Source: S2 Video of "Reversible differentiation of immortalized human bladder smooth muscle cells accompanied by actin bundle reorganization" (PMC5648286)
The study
The authors work with cultured smooth muscle cells from the bladder of a 68-year-old man. They used lentiviruses to add human cyclin D1, mutant human CDK4 and human telomerase to these primary cells, giving a line called hBS11. They then examine its growth, and its behaviour in growth and differentiation media.

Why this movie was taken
It is part of the basic description of how the transduced line grows, as a counterpart to a movie of the untransduced parental cells. It shows hBS11 cells in one phase-contrast field, with no fluorescent marker, no added drug mentioned and no separate panels. The exact medium for this movie is not stated; the line was maintained in growth medium at 37°C under 10% CO2. Frames were taken every 15 min for 68 h (272 frames), with a 20x objective. No clock or scale bar is visible in the frames supplied.

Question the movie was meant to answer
How do individual cells of this line behave over about three days in culture, in shape, movement and division, and how alike are they?

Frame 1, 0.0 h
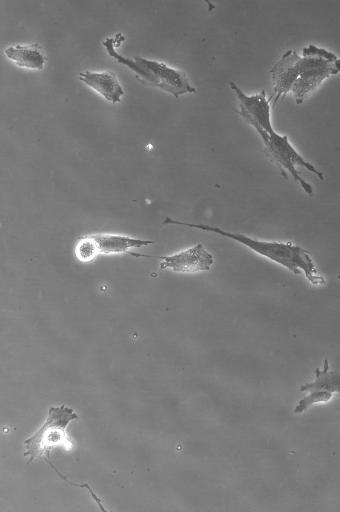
These are bladder smooth muscle cells from an older donor, crawling on a culture surface and given three genes to keep them dividing. From other work, cyclin D1 activates CDK4, which phosphorylates Rb and frees E2F to drive cells from G1 into S phase. The CDK4 mutant used in such lines typically resists the inhibitor p16, and telomerase maintains the telomeres that otherwise shorten with division. Adhesions and actomyosin should still set each cell's shape and movement, so the movie asks whether the cells divide, migrate and look alike. With no marker, it cannot report transgene expression or contractile proteins.

The culture starts sparse, with about a dozen cells and ample free surface, so contact should restrain few of them. Shapes already vary: one cell trails a long, thin process behind a broad, ruffled end, suggesting polarised crawling, while others are short and wedge-shaped or broadly spread, and a few touch neighbours. Two rounded, phase-bright bodies, one against an elongated cell and one over a spread cell with a long, thin process, have pulled away from the surface or lie on top of other cells. They could be entering mitosis, loosely attached or dying; one frame cannot decide, but division or respreading would.

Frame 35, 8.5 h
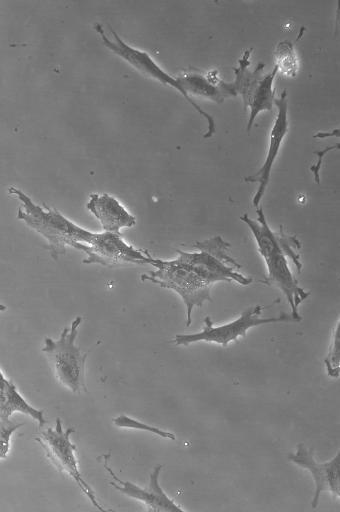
The cells are mainly crawling and reshaping, each cycling between extension and contraction. A short wedge-shaped cell travels through open surface to the central group, becoming two-legged, triangular, spindle-shaped, then compact again, so its shape is a passing stage of movement rather than a fixed subtype. Actin-driven protrusion, adhesion turnover and myosin-driven rear retraction probably power this. A cell near the lower left overstretches: its long process thins to a thread and parts by 7.0 h, leaving a sliver of cytoplasm behind.

Division has probably begun too. Both initially rounded bodies flatten within about half an hour, the lower one into what becomes an adjoining pair. The long-tailed cell pulls its process in, is a smooth sphere by 3.0 h and two touching, phase-bright bodies by 4.0 h, which fits cytokinesis. Its respreading is slow, lasting until about 5.8 h, and a seam then crosses the flat patch, as expected for two daughters. A cell at upper right rounds and respreads between 2.3 and 3.3 h. Some cells also enter across the edges, so cell number alone does not measure division. Neighbours meet, overlap and keep remodelling.

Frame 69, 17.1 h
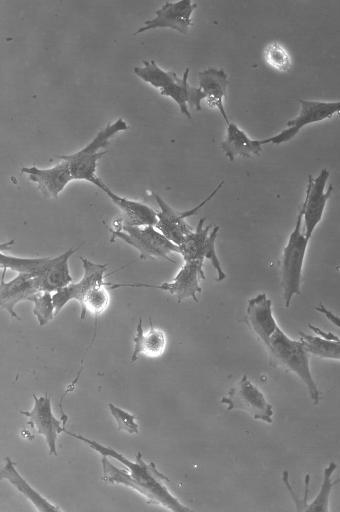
These cells now divide repeatedly, and cytokinesis itself is visible. A right-hand cell is a sphere at 13.0 h, two bright masses at 13.3 h and flat by 13.5 h. In the upper group, one of two elongated neighbours is a sphere at 15.3 h, two touching spheres at 15.6 h and flat by 15.8 h; the other rounds by 16.1 h, splits by 16.6 h and is flat by 16.8 h. A central cell is a doublet at 15.1 h. This sequence fits an actomyosin ring pinching the cell, followed by renewed adhesion. Readhesion is not always fast, since a lower cell rounded at 12.0 h stays compact, with only a ragged skirt, until about 14 h. Two more cells are round at 17.1 h, probably in mitosis.

The granular rounded cell at the upper right differs. It contracts against a neighbour early in the interval, is left alone at 11.8 h and then stays a dull, poorly spread disc, never a bright sphere, so it is probably weakly attached rather than mitotic. Meanwhile the migrating cells form and reshape clusters, drawing out long, thin tethers. The shed sliver below them keeps changing shape without an evident nucleus, so its cytoskeleton is probably still active.

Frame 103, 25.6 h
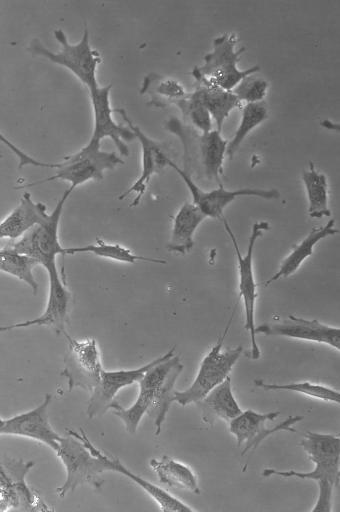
Several cells now pass through division, so proliferation is clear without relying on arrivals across the edges. Of the two cells rounded at 17.1 h, the upper becomes lobed and is flat by 17.8 h. The lower splits at 17.8 h, and by 18.1 h two flattening daughters pull apart, joined by a narrow bridge. Two more round up by 19.8 h, turn ragged by 20.3 h and spread over the next hour. A third, at the right, is a sphere at 20.3 h, double-lobed at 20.8 h, and not fully spread until about 22.3 h. In other cells, CDK1-cyclin B removes the integrin activator kindlin to dismantle adhesions at mitotic entry (PMC9106588); here readhesion then takes from a quarter of an hour to about two hours.

The granular, poorly spread cell also divides. It contracts into a bright sphere by 17.6 h, is figure-eight-shaped at 18.3–18.6 h and respreads slowly, with adjoining spread cells in its place by about 20.3 h. Weak attachment therefore did not mean that it was dying.

Between divisions, the cells keep crawling, gathering into a compact upper cluster that later loosens, and linking end to end around a cell-free space. These contacts are still being remodelled and have not organised the cells into aligned bundles.

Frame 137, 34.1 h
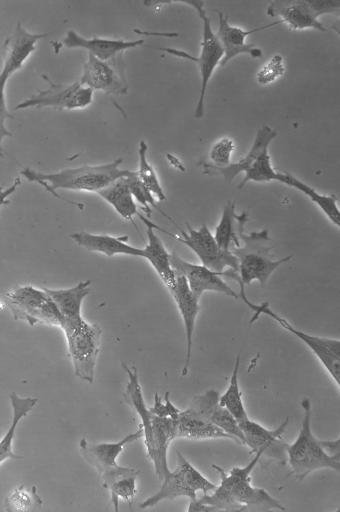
The cells now join into a long chain and then pull it apart, so their contacts act as temporary adhesions. Neighbours link from the upper left through the centre to the lower clusters between about 29.9 and 31.4 h, and by 34.1 h the chain has split into separate groups. One cell near the lower right spans the gap with a broad process at 32.6 h, then draws its body into the lower group, leaving only a hair-thin tether. Myosin contraction probably outpulls its front adhesion, perhaps through cadherin links to the neighbour. Because bare surface remains plentiful, crowding does not force this clustering.

Division continues throughout, with both lobes visible in several cells. In the lower group a cell is a sphere at 27.4 h, a doublet at 27.6 h and flat by 27.9 h. Another at the top edge splits at 28.9 h, one above the chain at 30.6 h, and one left of the lower group at 32.1 h. The chain cell's daughters spread straight onto its upper end, so division can add cells to a chain. A tethered cell rounded at 28.1–28.4 h flattens by 28.6 h without a visible doublet. Small, granular, poorly spread cells persist among broad and spindle forms, so behaviour remains heterogeneous.

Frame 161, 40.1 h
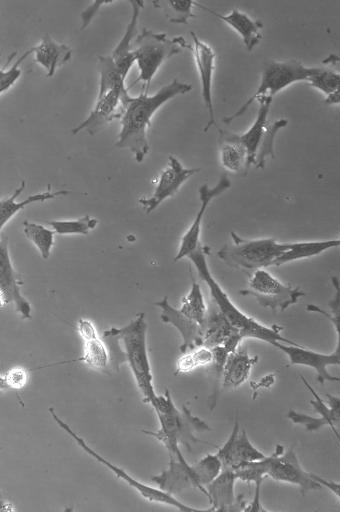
Several cells divide at nearly the same time. At 39.1 h the left-hand cluster is flat; a cell there is a sphere by 39.4–39.6 h and an unequal, phase-bright doublet by 40.1 h, while its neighbour rounds up on a hair-thin retraction fibre and is probably still in mitosis. In the central cluster one cell is a doublet at 39.6 h and a second, round beside it, is cleft into two lobes by 40.1 h. The doublets fit cytokinesis, with a contractile ring pinching the cell. Their timing could reflect sister cells cycling together, or chance. A smaller group divides earlier: an isolated cell is a sphere at 36.4 h, two touching bodies at 36.6 h and a flattening pair by 37.1 h, just as a left-edge cell splits, and an upper cell follows at 38.6 h.

Elsewhere, a bridge between the left-hand and upper groups at 36.1 h has broken by 37.1 h. Below the left-hand cluster, a spindle cell's body advances while its tip stays put, drawing out a very long tail, probably because rear adhesions release slowly.

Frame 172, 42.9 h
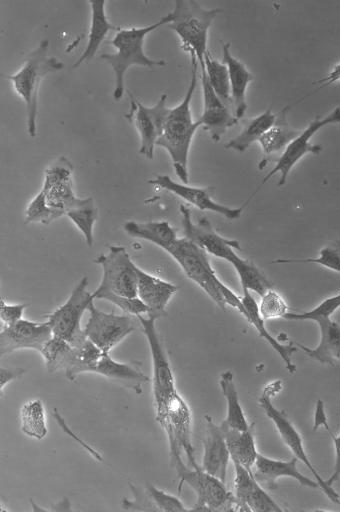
The daughters of the two doublets have readhered quickly: both doublets are gone by 40.6 h, replaced by flat cells with broad lamellae, so respreading takes half an hour or less. Another doublet in the upper group at 40.6 h is also flat by 41.2 h. A stalked cell on the left is round at 41.7–41.9 h, is two bright lobes at 42.2 h and has flattened beside a neighbour by 42.9 h, which fits cytokinesis and readhesion. A right-hand spindle cell is a sphere at 40.9 h and flat by 41.2 h with no doublet seen, so mitosis and brief contraction are both possible there. One newly rounded cell beside the central chain may be entering mitosis.

The long-tailed cell fails to retract its rear. Its tail thins until the tip becomes a rod by 42.2 h, joined to the body by a hair-thin thread that is still visible at 42.9 h. Traction probably exceeds adhesion release, but the cell has not visibly shed this tail.

The central cells also pull away from the chain, leaving short threads on the surface, and gather with the left-hand group, so contacts keep exchanging rather than maturing into aligned bundles.

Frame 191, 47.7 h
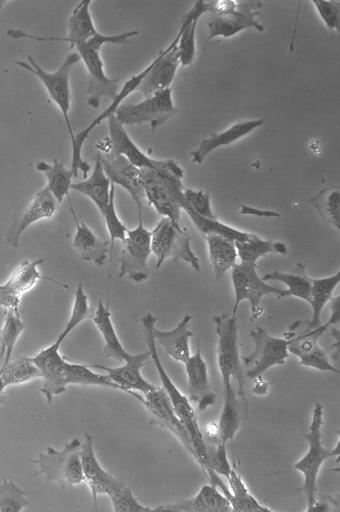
The left-hand cluster dissolves as its cells pull apart, while cells of the upper and central groups draw together, so these cells keep exchanging partners. The cluster narrows to a waist at 45.2 h and is strung out as slender cells by 46.2 h. Its last links stretch to threads at 46.9 h and have parted by 47.7 h, probably because traction overcomes cell-cell adhesion. In the lower group, spindle cells now lie side by side, a local alignment that may not last.

Division continues during this exchange. An upper-group cell is a sphere at 43.2 h, a doublet at 43.4 h and flat by 43.7 h, and a left-edge cell is a sphere at 45.2 h, two lobes at 45.4 h and spread within another half hour. The cell rounded beside the chain at 42.9 h is already flat at 43.2 h, too brief to identify as mitosis. A small bright body riding on the lower cells stays round throughout, so it is more likely dead or detached than mitotic.

The long-tailed cell creeps back along its thread, broadly rejoins the rod by about 44.2 h and then draws it in. A central spindle cell, in contrast, does shed material: its tip, still on a thread at 44.2 h, is isolated from 44.4 h onward.

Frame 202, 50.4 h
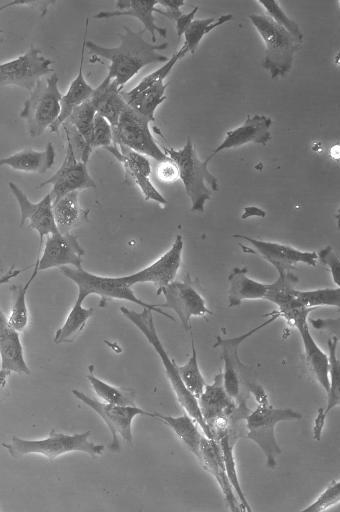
The central network tears and rejoins around a new gap, so these cells keep trading contacts. At 48.2 h the lowest central cells hang from the upper cluster by thin links; by 48.7 h they have separated, and the cluster has drawn up compactly, probably because myosin tension outpulled the junctions. The freed cells then meet the left-hand cells by about 49.9 h, forming an arc around the bare space. The long lower-left chain breaks between 49.4 and 49.9 h.

A cell at the cluster's lower edge is round and phase-bright at 50.4 h but absent as such at 49.9 h. Such fast rounding suggests mitotic entry, though division is not yet shown.

The spindle cells in the lower bundle remain side by side, so this alignment is more durable than most contacts. The isolated central fragment shortens from a rod to a crescent, suggesting that it retains active cytoskeleton. Another sliver, near a lower spindle cell at 48.7 h, looks detached by 49.2 h.

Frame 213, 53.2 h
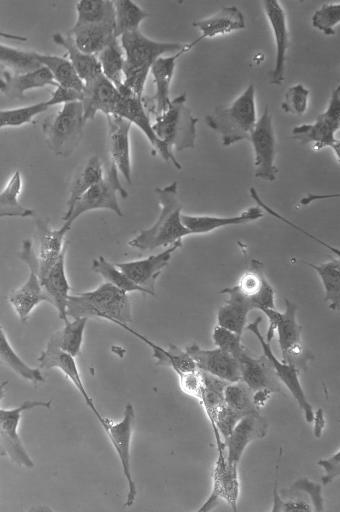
Division now comes in a burst: at least four cells finish rounding and respreading within about 1.5 h. The cell rounded at 50.4 h is ragged and elongating at 50.9 h, then flat by 51.4 h, supporting mitotic entry. A doublet in the right-hand group at 50.9 h is flat by 51.2 h. Two more cells in the upper cluster round in turn, at 50.9 and 51.4 h, and spread within the hour. A cell at the end of the central arc also rounds, at 51.9 h, and is flat by 52.2 h, though no doublet is seen. At 53.2 h two newly rounded cells suggest further mitoses. This loose clustering in time, after a lull of about three hours, may reflect related cells cycling together, or chance.

Divided cells rejoin the shifting network. The upper cluster extends down toward the left-hand chain, then parts from it by 52.7 h, while central and right-hand cells gather onto the lower group. The lower bundle's parallel spindles have largely given way to a compact, mixed cluster, so that alignment was temporary too. A cell freed from the upper cluster reaches the isolated fragment by 51.4 h and remains in contact; whether they fuse or merely adhere is unresolved.

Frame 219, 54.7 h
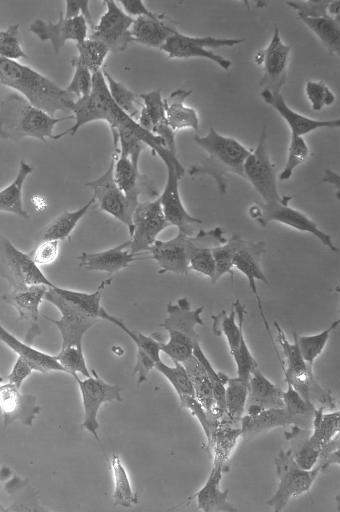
The two cells rounded at 53.2 h both complete rapid rounding and respreading. The upper one is already two unequal, phase-bright lobes at 53.4 h and flat by 53.7 h, which fits cytokinesis. The other stays round at 53.4 h, elongates along the edge of the lower cluster and is flat by 53.9 h, so it probably divided too. At 54.7 h a left-hand cell has newly rounded, perhaps entering mitosis, while another at the left edge, round by 54.2 h, is starting to spread.

Cells at the top of the lower group, probably including these daughters, reach the central cells by 54.2 h, then pull away from their old neighbours on two threads; one is gone by 54.7 h. An upper-cluster spindle cell meanwhile joins the central cells, making one continuous network. Actomyosin traction probably breaks the older contacts as new ones form. To the right, a cell's body slides along its long, thin process, suggesting that the process led rather than trailed.

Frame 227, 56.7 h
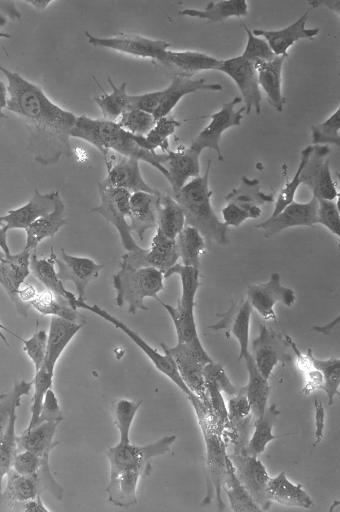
Division continues in quick succession, with three cells splitting almost together. The left-hand cell that had newly rounded is brightest at 55.0 h, lobed at 55.2 h, ragged by 55.5 h and flat by 56.0 h, supporting the suggested mitotic entry. A cell below it, round at 55.0 h, is plainly two touching bodies at 55.2 h, and one in the upper cluster is lobed at 55.2 h and flat by 55.5 h; both fit cytokinesis. At 56.5 h two more are round, one in the left-hand group and one at the right. By 56.7 h the left one has become adjoining bright lobes that fit cytokinesis, while the right one is irregular and may be following.

The central cells part from the lower group's right side but are reached by a cell from its top by 55.5 h, making a column from upper cluster to lower group by 56.7 h. A slender cell loses its threads to the central cells, retracts its process and settles beside the left-hand group. Another leaves the left-hand chain, follows a thin process to an isolated cell and forms a pair. Traction probably pulls each body toward whichever contact holds best.

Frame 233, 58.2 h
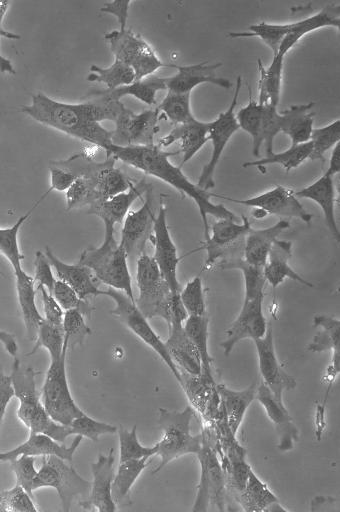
These cells again divide and exchange partners at once. In the upper group, the outer of two end-to-end spindle cells is flat at 56.7 h and a bright sphere by 57.0 h. It stays round through 57.7 h, then becomes ragged and is flat by 58.2 h. That timing fits mitosis, with fast adhesion loss at entry and rapid readhesion afterwards, although two daughters are not clearly resolved. The left-hand doublet has flattened into small, adjoining cells by about 57.2 h. The irregular right-hand cell probably divided too: by 57.0 h a slender cell stretches from it toward the neighbouring column, which it joins by 57.5 h.

A broad cell peels off the central column, trailing threads, and reaches the right-hand column by 58.2 h. The ragged, isolated cell nearby has become a spindle bridging the upper and right-hand groups by 57.5 h, later keeping only a thin link to the upper group. The lower pair, formerly isolated, now touches the lower group. Protrusion probably makes each new contact before myosin traction strips the old ones.

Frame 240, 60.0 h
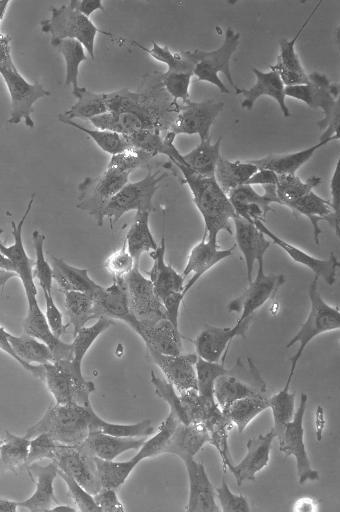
These cells keep dividing as the network pulls apart and reconnects. In the upper-right group, an elongated cell flat at 58.2 h is phase-bright by 58.5 h and a sphere at 58.7 h. It is ragged by 59.2 h and largely flat by 59.5 h, and several small, adjoining cells lie there by 60.0 h. This fits mitosis with rapid readhesion, though the daughters are inferred. Two more cells, one beside the central column and one near the lower edge, round between 59.7 and 60.0 h, perhaps entering mitosis.

The long spindle cell bridging the upper and right-hand groups draws in its trailing threads and becomes broader and shorter, probably as myosin contraction pulls it toward its firmer contacts. A neighbour's lamella reaches it by 59.5 h but has retracted by 60.0 h, leaving fine fibres. A link in the top group thins to a beaded thread. At lower right, a sliver stays put after the cell tethered to it leaves, a likely shed fragment.

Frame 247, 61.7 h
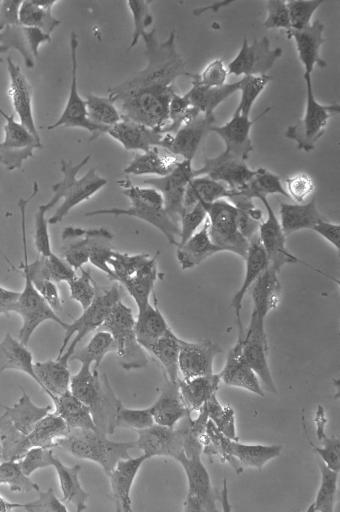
Division itself now seems to remodel the network, because a bridging cell gives up its long process when it rounds for mitosis. A spindle cell linking the upper cluster to the lower group is still spread at 60.5 h. By 60.7 h it is a phase-bright sphere, with two thin retraction fibres still reaching the upper cluster. At 61.0 h it is two touching bodies, and by 61.2 h it is ragged and the bridge is gone. Small, adjoining cells with a broad, ruffled lamella lie there by 61.5–61.7 h, probably including its daughters. It stays against its lower neighbours throughout. In other cells, mitosis weakens adhesion to the matrix but strengthens adhesion to neighbours (PMC10104879), so the far link probably fails because the process shortens, rather than because the cell lets go of every neighbour.

Nearby, the spindle cell below the upper cluster is a sphere by 60.2 h and lobed and ragged by 60.5 h, then spreads into what look like two small cells by 61.5 h, which fits cytokinesis. The two cells rounded at 60.0 h respread by 60.5 and 60.7 h, supporting mitosis. Two more are round at 61.7 h.

Meanwhile, right-hand cells stretch into a long column reaching the lower group, partly replacing the lost link, and cover a small bright body that previously lay in open space.

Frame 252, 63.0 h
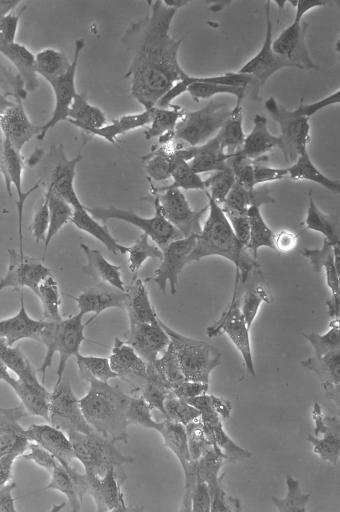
Mitosis peaks again, and here the daughters themselves rebuild contacts. The round cell on the right is a bright oval at 62.0 h and two adjoining bodies by 62.2 h, clear evidence of cytokinesis. The pair stretches out by 62.5 h into a slender bridge between the cluster and cells at the right edge, so readhesion begins almost as soon as the cell splits. The other round cell becomes two lobes by 62.2 h, then lies flat as parallel, elongated cells. A cell at the upper cluster's left goes from flat at 62.0 h to a sphere at 62.2 h, is lobed by 62.5 h and is flat by 63.0 h, where slender cells, probably its daughters, restore the link leftward. Two lower cells round and respread similarly, and a right-hand spindle becomes a sphere by 63.0 h, perhaps entering mitosis.

The column to the lower group, in contrast, breaks by 62.5 h; its freed cells shorten and stay tethered above, probably pulled by myosin tension. Left-hand cells extend to the central cluster, forming another temporary connection.

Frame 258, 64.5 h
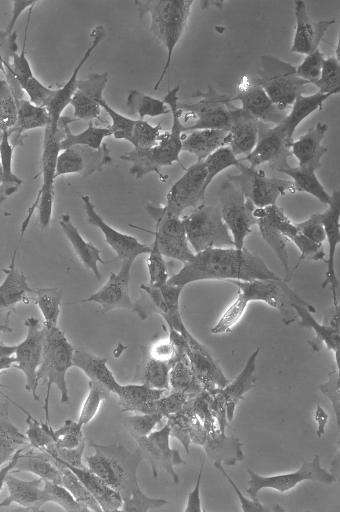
The round right-hand cell proves mitotic: it stays a sphere through 63.5 h, elongates at 63.7 h and is two phase-bright lobes by 64.0 h, then largely flattens by 64.2–64.5 h. It therefore spends about an hour rounded before a fast cytokinesis and readhesion. A left-edge cell rounds by 63.2 h, is lobed by 63.5 h and is flat by 64.0 h. At lower left a bright-edged, contracted cell gives way to a doublet at 64.2 h and small adjoining cells by 64.5 h, probably daughters. A cell atop the lower group rounds by 64.2 h, and the tapered cell beneath the arch draws up by 64.5 h; either may be entering mitosis.

The large upper cell thins its link to the cluster into a thread and parts by 64.5 h, and the left-hand connection to the centre snaps by 64.0 h. Upper and right-hand cells meanwhile spread into a more continuous patch. The granular bright body there lies on the cells until about 64.2 h but is in the open space beside them by 64.5 h without ever respreading, so it is probably loosely stuck debris.

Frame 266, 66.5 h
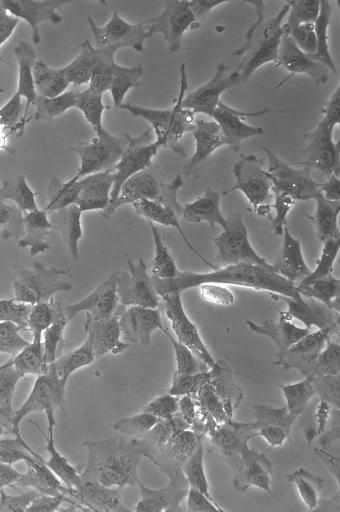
Beneath the arching cell, a smaller cell uses its neighbour's edge as a track. The tapered cell draws up against the arch by 64.7 h and lies flat along it by 65.2 h. It slides to the arch's left end by 65.7 h, forms a short tail by 66.2 h, then contracts into a granular, phase-bright oval by 66.5 h. Its earlier contraction was therefore not mitosis; the new one could be mitotic entry or another retraction. The arch cell narrows from a broad lamella to a slender span, probably under myosin tension between its two anchored ends.

The sphere atop the lower group is ragged by 64.7 h and replaced by slender, flat cells by 65.2 h, supporting mitosis. A bright, rounded cell appears at the left edge at 66.2 h.

The upper and right-hand patch opens into wide gaps, while left-hand cells spread and join the column beside the arch.

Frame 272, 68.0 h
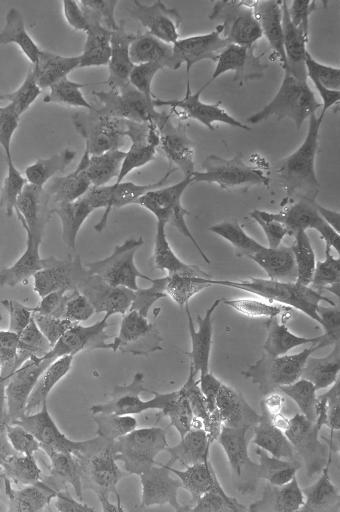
The cells are still dividing at the end of the movie. A cell right of the lower group is flat at 67.2 h, a phase-bright sphere by 67.5 h and two adjoining bright bodies by 68.0 h, which clearly fits cytokinesis. A left-hand cell is round at 66.7 h, double-lobed at 67.0 h and largely flat by 67.2 h, so readhesion again follows quickly.

The oval cell beneath the arch was not in mitosis: it becomes ragged, rounds partly again at 67.5 h, then stretches into a single spindle by 68.0 h, so its rounding was another contraction. The arch's left arm thins to fibres as its body shifts right. The column below it parts by 67.2 h, and the lower cell sends up two prongs, one of which nearly or just regains contact by 68.0 h, probably through actin-driven protrusion.

After 68 h the field is much denser, yet shapes remain mixed and gaps persist, with no stable aligned bundles.

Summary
Each bladder smooth muscle cell alternates between crawling and dividing. Actin-driven protrusion, adhesion turnover and myosin contraction probably power the crawling, while the added cyclin D1 and CDK4 should favour G1 exit, though no marker reports them. About a dozen sparse cells at 0 h polarise, retract and change shape within hours. The first likely cytokinesis within the movie is at 2.8–4.0 h, a clear one follows at 13.3 h, and divisions then recur to the end, with nearly 80 rounding episodes that look mitotic. A cell is usually phase-bright and round for about 0.5–1 h. Daughters often flatten within half an hour, but some, chiefly early, take one to two hours. The area the cells occupy grows roughly fourfold, though some crossed its edges. Throughout, cells join into chains and clusters that traction pulls apart, as at 29.9–34.1 h and 46.2–47.7 h, and overstretched processes sometimes leave fragments behind, as by 7.0 and 44.4 h. At 60.7–61.2 h mitotic rounding also breaks a link, and daughters sometimes rebuild one. At 68.0 h the cells are crowded but still dividing, with gaps and no stable aligned bundles.

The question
The movie answers this partly. It is clear that the cells divide repeatedly (doublets at 13.3, 15.6, 27.6, 40.1, 62.2 and 68.0 h, among many), remain motile and keep changing shape. They share one behavioural repertoire: crawling, brief contact, rounding, respreading. At any moment they look unalike, with spindle, broad, triangular and granular forms together at 40.1, 53.2 and 68.0 h, but single cells pass between such forms, and even a poorly spread granular cell divided at 18.3 h. Much of the variety is therefore probably behavioural state rather than fixed subtype. Cycle length and its spread between cells remain unanswered, because daughters were rarely followed to their next division and cells cross the edges. The movie alone cannot credit the transgenes or show smooth muscle identity.

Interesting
Mitosis may loosen the cell network. A bridging cell rounds and divides as its far link is lost at 60.7–61.2 h, and a daughter pair forms a new bridge at 62.2–62.5 h. The individual events are clear, but their general importance is uncertain, because in other cells mitosis strengthens adhesion to neighbours (PMC10104879), and this cell kept its near contacts. Labelled cadherin and tracked contacts, with and without a CDK1 inhibitor, would test it.

Divisions look bunched, for example near 15–18, 39–41, 50–52 and 60–62.5 h, with lulls before 11 h, at 33–36 h and at 47–50 h. Compared with a smoothly rising random rate the bunching is only borderline, and depends on the time bin, so related cells keeping similar cycle times and chance are both possible. Lineage tracking with a FUCCI reporter would decide.

Some rounding is not division. One cell contracts to a bright oval at 66.5 h and is a single spindle by 68.0 h, and a few others brighten for only a frame or two without a visible doublet. This probably reflects bursts of contractility or weak adhesion, so counting bright cells would overestimate mitosis. I am fairly sure for the first cell, less so for its cause. Labelled histone would separate the two states, and a calcium reporter plus ROCK inhibition would test contraction.

